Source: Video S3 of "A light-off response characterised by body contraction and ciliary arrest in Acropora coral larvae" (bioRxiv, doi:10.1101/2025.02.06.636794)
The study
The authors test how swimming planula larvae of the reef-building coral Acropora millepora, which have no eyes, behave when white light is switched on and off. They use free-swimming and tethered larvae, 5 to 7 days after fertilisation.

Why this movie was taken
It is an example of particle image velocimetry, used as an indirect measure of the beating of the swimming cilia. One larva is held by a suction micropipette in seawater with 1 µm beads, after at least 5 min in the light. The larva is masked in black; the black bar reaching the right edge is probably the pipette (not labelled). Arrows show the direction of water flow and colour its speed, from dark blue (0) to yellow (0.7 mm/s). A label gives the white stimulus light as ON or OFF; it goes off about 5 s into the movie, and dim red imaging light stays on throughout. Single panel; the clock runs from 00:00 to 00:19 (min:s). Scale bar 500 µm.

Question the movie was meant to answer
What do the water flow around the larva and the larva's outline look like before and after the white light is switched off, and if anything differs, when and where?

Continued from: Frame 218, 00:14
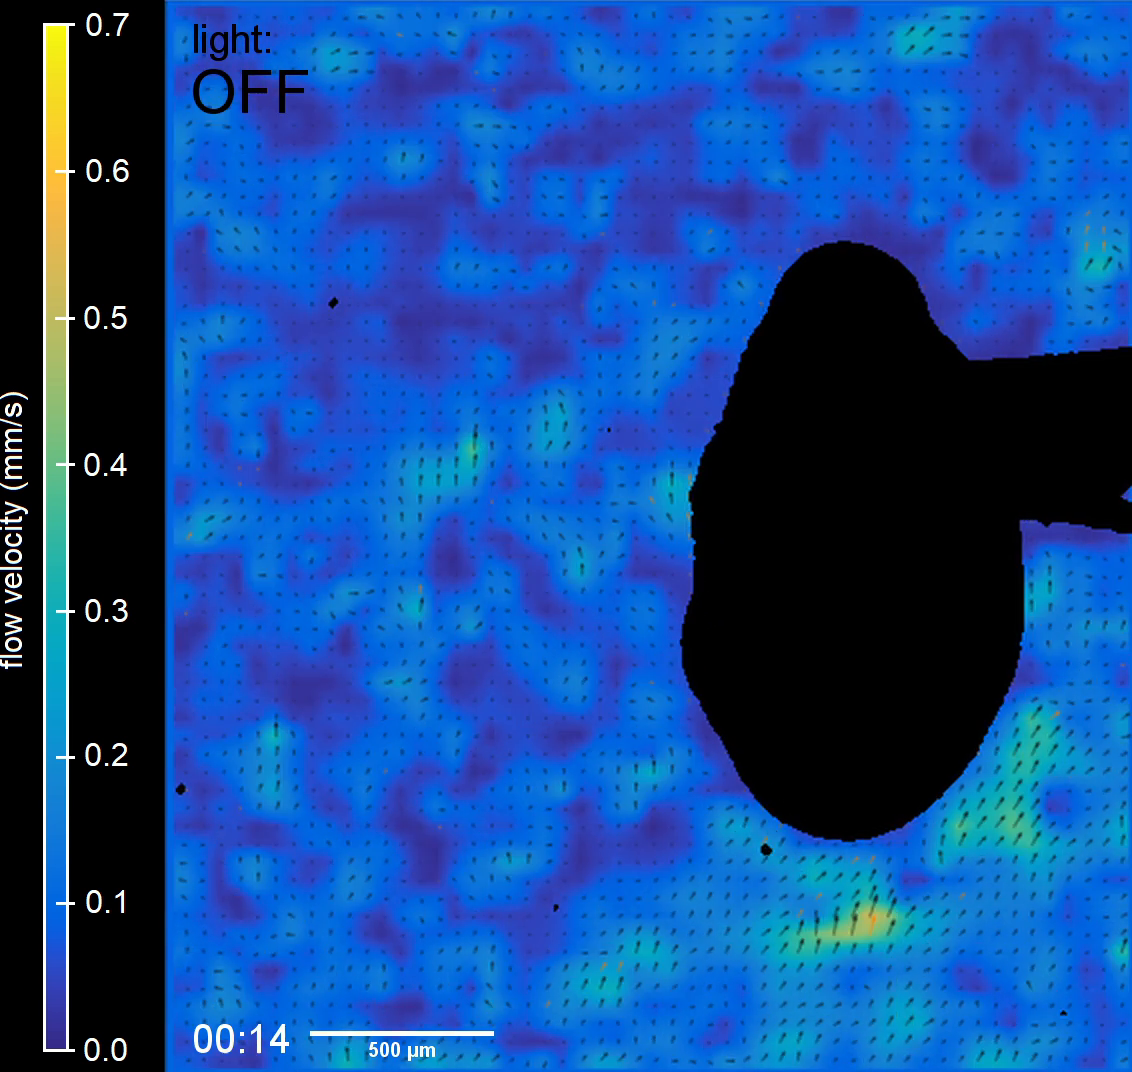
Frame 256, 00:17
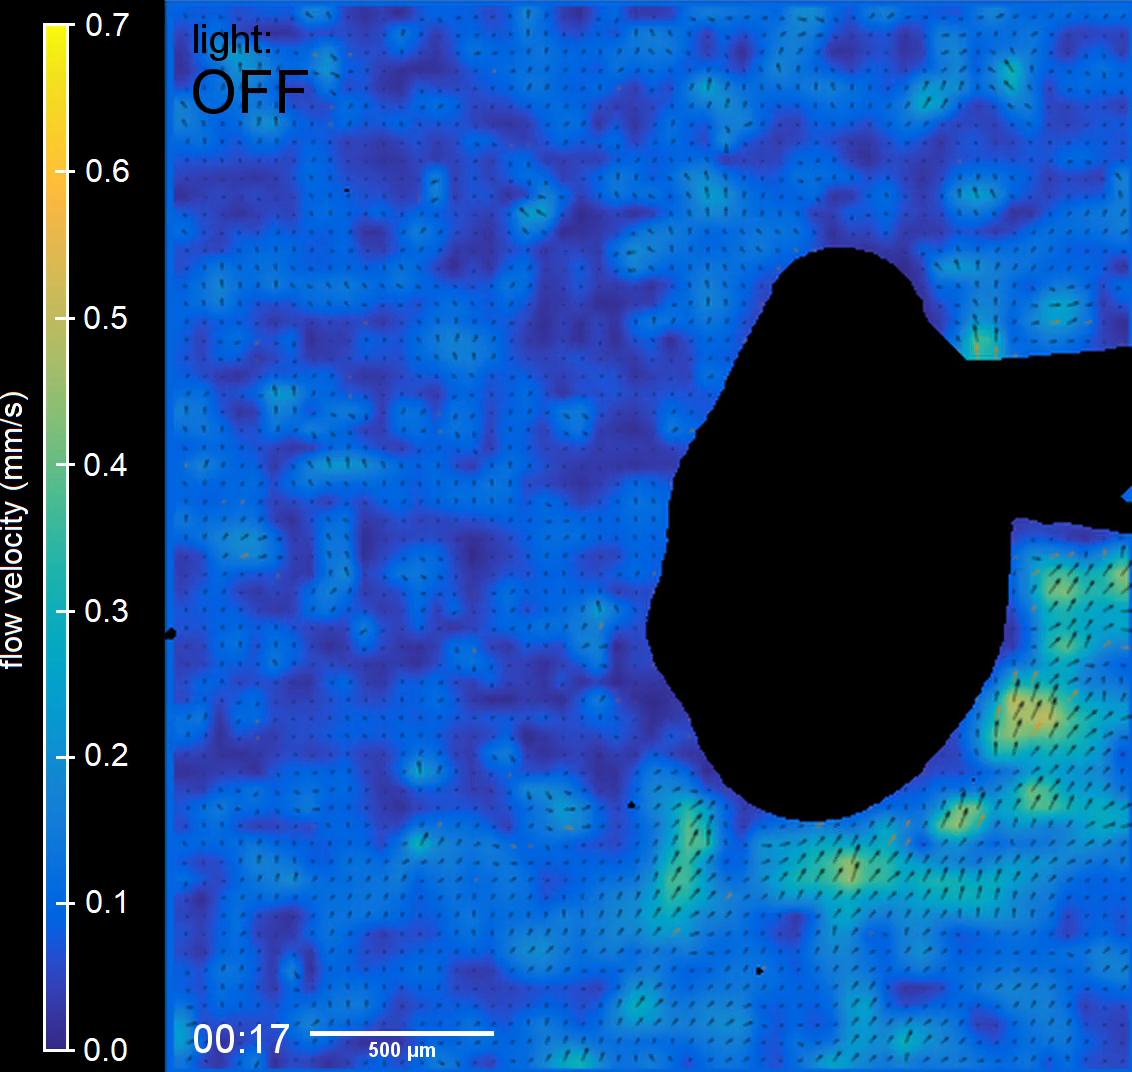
About twelve seconds into darkness, cilia on the pipette side have partly recovered their drive, while those along the free flank have managed at most a weak, short revival. Flow from the presumed aboral tip up the pipette side strengthened through 00:15 and 00:16, with patches reaching 0.6-0.7 mm/s, then eased to about 0.3-0.5 by 00:17. Beside the upper free flank, water moved together in the original direction at around 00:16, typically near 0.15 mm/s, about a quarter of its speed in the light, and this had faded by 00:17. Free-flank cilia may have beaten briefly again, or the pipette-side current may have dragged this water along. The white light is still off, so the inhibition can lift at least temporarily, through adaptation, a fading signal or intermittent beating. Inflow beside the tip comes and goes but does not become a strong stream along the free flank.

The body shortens by roughly another 70 µm and its lower part broadens by about 5%, while the tip swings about 90 µm toward the free flank. The swing slowed rather than sped up as pipette-side pumping recovered, so contractile cells probably drive it more than uneven thrust. In a free larva, both effects would turn it toward the slowed flank.

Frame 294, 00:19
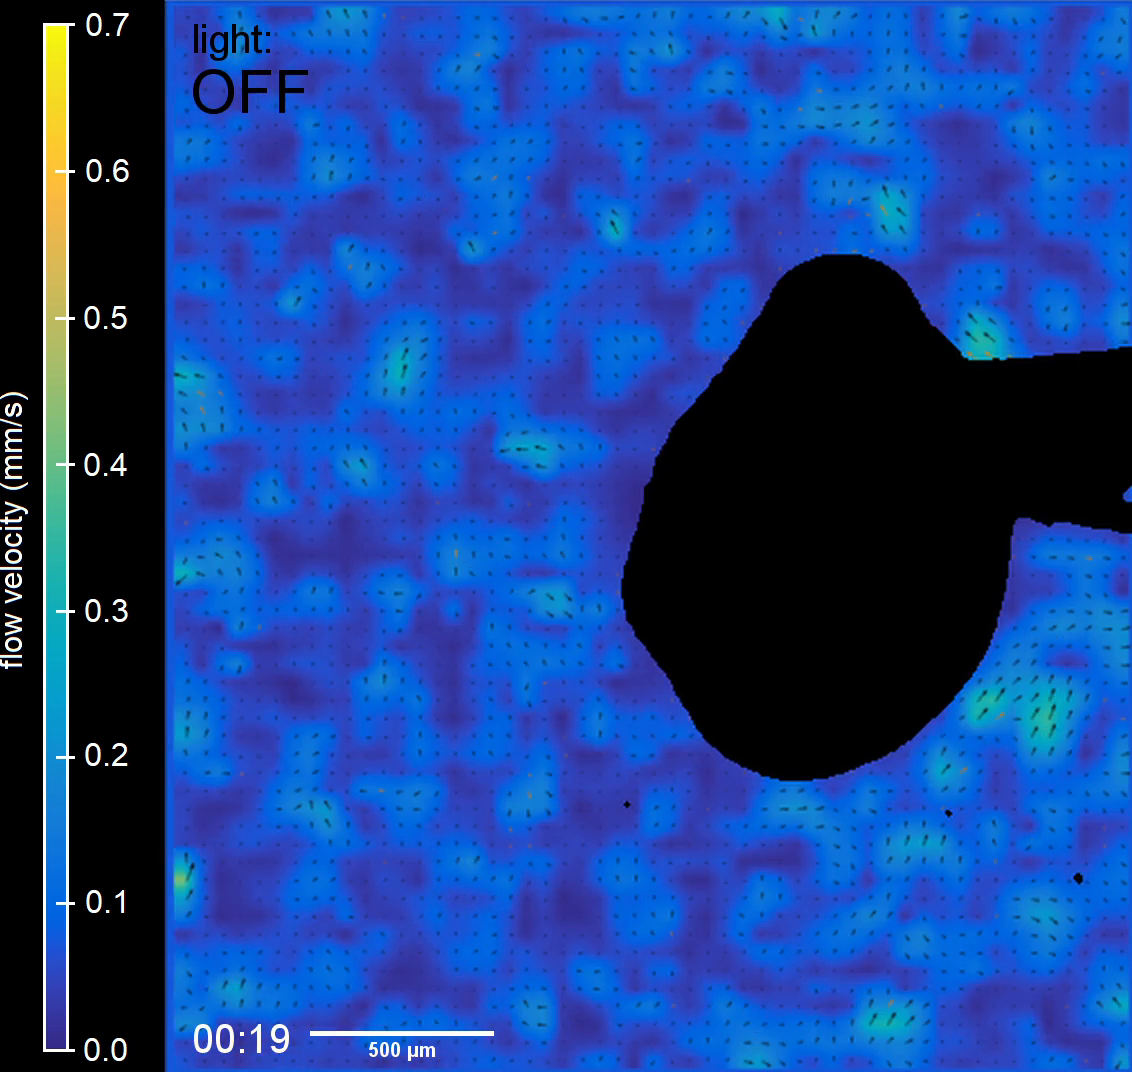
By about fourteen seconds into darkness, the pipette-side cilia have lost much of their regained drive, while those along the free flank still produce no coherent stream. Flow up the pipette side reached about 0.7 mm/s in one brief patch late in 00:17 and stayed near 0.4-0.5 through 00:18, but has now fallen to about 0.2-0.3. Inflow at the presumed aboral tip shrank over the same period and is now mostly below 0.2 mm/s. My earlier reading of recovery through adaptation is therefore weakened: these cilia may instead beat intermittently under continuing inhibition. The movie ends too soon to tell whether this latest drop lasts.

Contraction continues steadily. The body shortens by about 120 µm, faster than in the previous interval, and the free flank bulges outward, widening the lower body by about 7%, as expected if tissue volume is roughly conserved. The tip swings only about 50 µm, so shortening now dominates bending. Contractile cells thus keep working while ciliary drive fluctuates, suggesting the two effectors are at least partly separately controlled.

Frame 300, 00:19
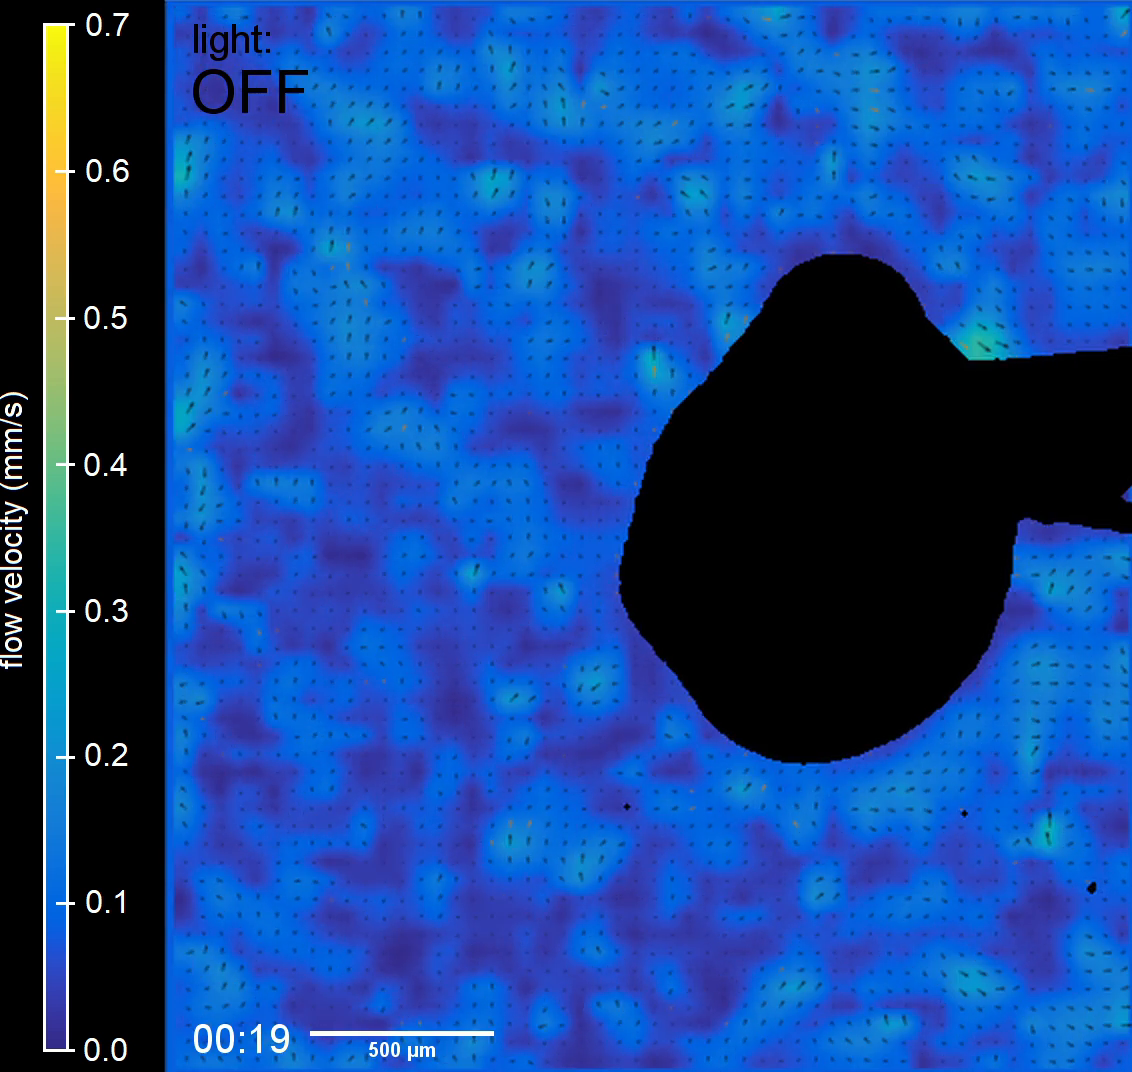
In this last 0.4 s or so, the pipette-side cilia lose most of their remaining drive while the planula keeps contracting, so ciliary output is near its lowest of the movie. Flow up the pipette side fades from patches near 0.3 mm/s to mostly 0.1-0.2, and the free flank still has no stream. A suspended particle below the free flank barely moves, so much of the scattered 0.1-0.2 mm/s there is probably measurement noise. Two particles nearer the pipette side drift away at about 0.1 mm/s, showing that some water still moves there.

The presumed aboral end draws back steadily by about 45 µm, roughly twice the recent average rate, while the opposite end stays put and the lower body widens slightly. The tip no longer swings toward the free flank, probably because contractile cells are now shortening more evenly around the body. Retreat at about 0.1 mm/s could itself stir nearby water, so the weak residual flow no longer proves active beating.

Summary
The planula's ciliated epithelium pumps water; because the pipette holds the larva, ciliary thrust appears as bead flow. In light (00:00 to 00:05), water runs from the presumed aboral end along the free flank and past the opposite end, often at or above 0.7 mm/s. Pumping continues for roughly 3 s after light-off. The free-flank stream then narrows from 00:08, halves by about 00:09.7 and collapses soon after 00:10. Pipette-side flow falls after it, nearly stops at about 00:13, partly revives through 00:15-00:17, and fades again by 00:19. A weak, brief movement in the original direction also returns beside the upper free flank at about 00:16. No sustained reversal appears, so reduced, intermittent or uncoordinated beating is more likely than reversed beating.

The body also changes. It begins to bend toward the free flank at about 00:08 and to shorten at about 00:08.5, nearly together with the ciliary slowing. It goes from about 2.0 to 1.4 mm long by 00:19, while the lower body broadens by about 30%. Contractile epithelial cells probably drive this. Light loss is thus followed by changes in two effectors, cilia and contractile tissue. Opsins are likely sensors: those characterised from A. millepora planulae respond to blue or UV light [PMC9884665], so dim red light may be close to darkness for the larva. The sensor and the nerve or epithelial signal are not visible here.

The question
Before light-off, a strong directional stream bathes the free flank and the body is elongated (00:00, 00:05). Flow is still strong at 00:07, weakens from 00:08, and is mostly below 0.2 mm/s along the free flank from 00:11 to the end. Pipette-side flow falls later and fluctuates (near 0.1 mm/s at 00:13, 0.5-0.7 mm/s patches at 00:16-00:17, mostly 0.1-0.2 at the end, little above the disordered motion in distant water). The outline bends from about 00:08, shortens by about 30% and becomes pear-shaped by 00:19.

The movie answers the descriptive question clearly for this larva. It answers causation only partly: there is one larva and one light-off, with no steady-light control or return of light, and bead flow cannot resolve individual cilia. The study's other movies support a light effect on shape: another tethered larva starts to shorten 2.5-4 s after light-off, and one taken through repeated cycles shortens in the dark and lengthens again in the light.

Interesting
1. Cilia on the two sides respond differently: pipette-side flow falls later and revives strongly, while the free flank regains at most about a quarter of its speed for a second or two. This could mean regional control or intermittent arrest, but suction, bending, limited view or water dragged along by the stronger side may contribute. The difference is fairly clear; its cause is uncertain. Test by rotating or re-gripping larvae and filming cilia at high speed on both sides.

2. Contraction continues while ciliary drive fluctuates, and it broadens the lower body while the upper end stays narrow. The effectors may be partly separately controlled, as proposed for sea-anemone larvae, where the nervous system shapes the body but has little effect on ciliary beating [PMC13499137]; or the pipette may shape the contraction. Confidence is moderate for separate later time courses and low for separate control. Test by imaging free larvae, blocking contraction while recording cilia, and imaging calcium in both tissues.

3. Ciliary drive outlasts the light by about 3 s, and bending and shortening start after almost the same delay. A shared slow step, such as phototransduction, signal spread or a threshold, could time both. The delay is well supported here, but its cause is unknown; free larvae of A. tenuis slow after about 10 s and swim slowest 30-40 s after dimming [PMC7572417]. Test with repeated light steps of different intensity and wavelength, dark pulses of different length, and opsin or synaptic perturbation.

